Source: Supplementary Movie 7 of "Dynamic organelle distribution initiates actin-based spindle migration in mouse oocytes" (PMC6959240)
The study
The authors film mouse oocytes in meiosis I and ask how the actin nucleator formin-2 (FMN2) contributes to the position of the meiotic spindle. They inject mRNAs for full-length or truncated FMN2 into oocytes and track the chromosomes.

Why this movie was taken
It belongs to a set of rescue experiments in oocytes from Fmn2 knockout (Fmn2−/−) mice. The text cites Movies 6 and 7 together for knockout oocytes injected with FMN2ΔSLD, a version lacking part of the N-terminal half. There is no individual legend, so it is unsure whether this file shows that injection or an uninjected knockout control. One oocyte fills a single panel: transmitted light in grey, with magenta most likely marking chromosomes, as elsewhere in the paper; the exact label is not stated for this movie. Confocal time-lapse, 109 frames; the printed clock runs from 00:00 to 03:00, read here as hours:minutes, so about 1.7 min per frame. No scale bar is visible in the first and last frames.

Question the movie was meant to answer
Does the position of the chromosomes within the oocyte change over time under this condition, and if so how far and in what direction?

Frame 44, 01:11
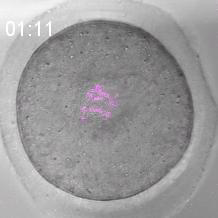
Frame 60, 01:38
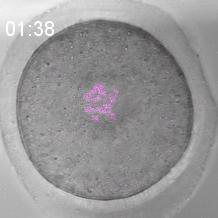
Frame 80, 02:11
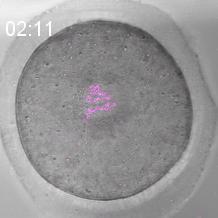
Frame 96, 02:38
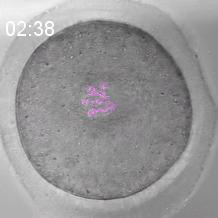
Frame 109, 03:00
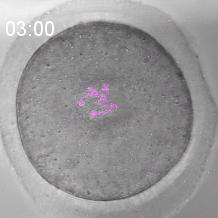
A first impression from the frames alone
Chromosome clumps leave the mass on opposite sides at different times: one is lost from view within minutes, one stays out. Seen: a clump stands apart beside the smoother zone at about 00:45-00:53, then is no longer distinct. From about 02:38 another moves out on the other side by roughly 4% of the cell diameter (read by eye) and is still apart at 03:00. Inference: individual bivalents may be making excursions toward opposite poles, as expected if attachments are being made and lost, and the late one fails to return within the movie. Established: actin also enters the mouse oocyte spindle and supports kinetochore fibres and chromosome alignment. A missing FMN2 function could therefore impair congression as well as migration, which the positional question does not cover.

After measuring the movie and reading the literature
Small chromosome clumps briefly stray from the cluster
In one mouse egg cell lacking formin-2, small chromosome clumps move slightly out of the central group; similar straying occurs in cells rescued with working formin-2, so this movie cannot show that losing formin-2 is the cause.

What could not be shown comes first. Nothing here tests attachments or a cause: there is no kinetochore or microtubule label, no 3D track, and one oocyte per condition. In a test for separation lasting 5 minutes or more, only one of the two reported clumps passes, the late one. The early one is visible by eye in frames 28-33 and raises local brightness from 10-22 to mostly 36-54 before it falls to 15, but the most separated clump at that time lies at the lower left and was not reported.

The late clump moves left from frame 95, reaches a gap of 4.7% of the cell diameter at frame 101 in the single-frame measure, touches the mass again around frames 103-104, and is at most 2.3% away at the end; by one threshold the final gap is zero. It has not clearly 'stayed out'. The two clumps are about 120-135 degrees apart, not truly opposite.

Supplementary Fig. 1b shows what looks like this oocyte, labelled Fmn2-/-, with the late clump at 3:00. The movie is therefore most likely the uninjected knockout.

Is the straying due to loss of formin-2? The evidence is split. Sustained excursions occur in 4 of 5 other movies, including 2 of 3 oocytes with working formin-2. In the full-length rescue a clump begins 7.9-9.2% away and rejoins, then another stands out elsewhere for about ten minutes and rejoins. Against this, the single untreated control has none, and the share of frames with a gap is higher in all three movies with formin-2 missing or displaced (0.22-0.73) than in all three with it working (0-0.14). The two movies in knockout oocytes without working rescue also have broader clusters. Viewing angle, stage, sampling and the authors' choice of movies could produce these differences, so I keep the formin-2 reading at 18%.

Ordinary chromosome movement during alignment, seen in a few optical sections, remains most likely, about 65%. That each clump is one bivalent is inference.

The source paper already covers the point: its text reports imperfect alignment in some knockout, ΔSLD and SLD oocytes and in some wild-type ones, and a reviewer asked whether formin-2 serves alignment; the authors replied that chromosomes oscillate even in untreated oocytes. Actin is linked to chromatid realignment in mouse meiosis II eggs. What is left as new is the timing of particular clumps in one cell. A real test would score excursions in 3D, with spindle and kinetochore labels, in many knockout and wild-type oocytes.

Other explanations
1) Focus or rotation alone, no real excursion: about 12%. For: six or seven 2 µm sections; a faint lower-left spot fades in place at frames 91-94. Against: the late clump moves about 7 px sideways between frames 95 and 101 and stays bright.
2) Formin-2 loss makes excursions longer or more frequent: about 18%. For: the 3-against-3 ordering of time with a gap; minor-axis SD 4.5% (Movie 7) and 4.4% (Movie 6) against 2.2-2.4% (Movies 1, 4, 5), Movie 2 3.4%. Against: one movie per condition, chosen by the authors; viewing angle, stage, frame interval and compression differ between files; the largest returning excursion among these is in the full-length rescue.
3) Compression or threshold artefact: about 5%. For: block edges, threshold-dependent gaps. Against: the late clump is visible in the still at 3:00 in Supplementary Fig. 1b.

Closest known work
Nearest: PMC6959240 (opened), the source: same oocyte pictured, imperfect alignment in Fmn2-/- and some wild-type oocytes stated, reviewer's question on FMN2 and alignment; left as new only the timing and sides of particular clumps in one cell. PMC9858517 (opened at passages): mouse meiosis II eggs; misaligned chromatids realign in ~62% of cases in control against ~31% with cytochalasin D, some cycle between spindle sides; same link of actin to realignment, but meiosis II chromatids and a drug. PMC6789129 (opened at passages): human MII oocytes, well-aligned in 12/18 untreated, 5/17 latrunculin, 2/6 cytochalasin; differs in species, stage, drug. PMC12457643 (opened at passages): congression, prometaphase belt and oscillation in mouse meiosis I; background. PMC10014578 (abstract only): Formin-2/Spire actin clusters chromosomes in human and porcine oocytes. Mogessie and Schuh 2017 (Science), known only through its citation in PMC9858517; not opened.

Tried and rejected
Single-frame largest-gap traces flicker in the main movie and Movie 4 because compressed chroma breaks up the mask; replaced by ~5-min medians, where Movies 1, 2 and 6 have one frame per window, so the comparison is not fully matched. Even there the main movie's run at frames 9-22 (up to 8.4%) is lower left and may be partly mask break-up. Fitted circle for the main movie was slightly off centre; percentages are approximate. Cluster thickness rejected as a genotype test because spindle orientation is unknown. Bar direction as spindle axis: suggestive only. Searches for single-bivalent excursions and Fmn2 knockout alignment found no closer paper.

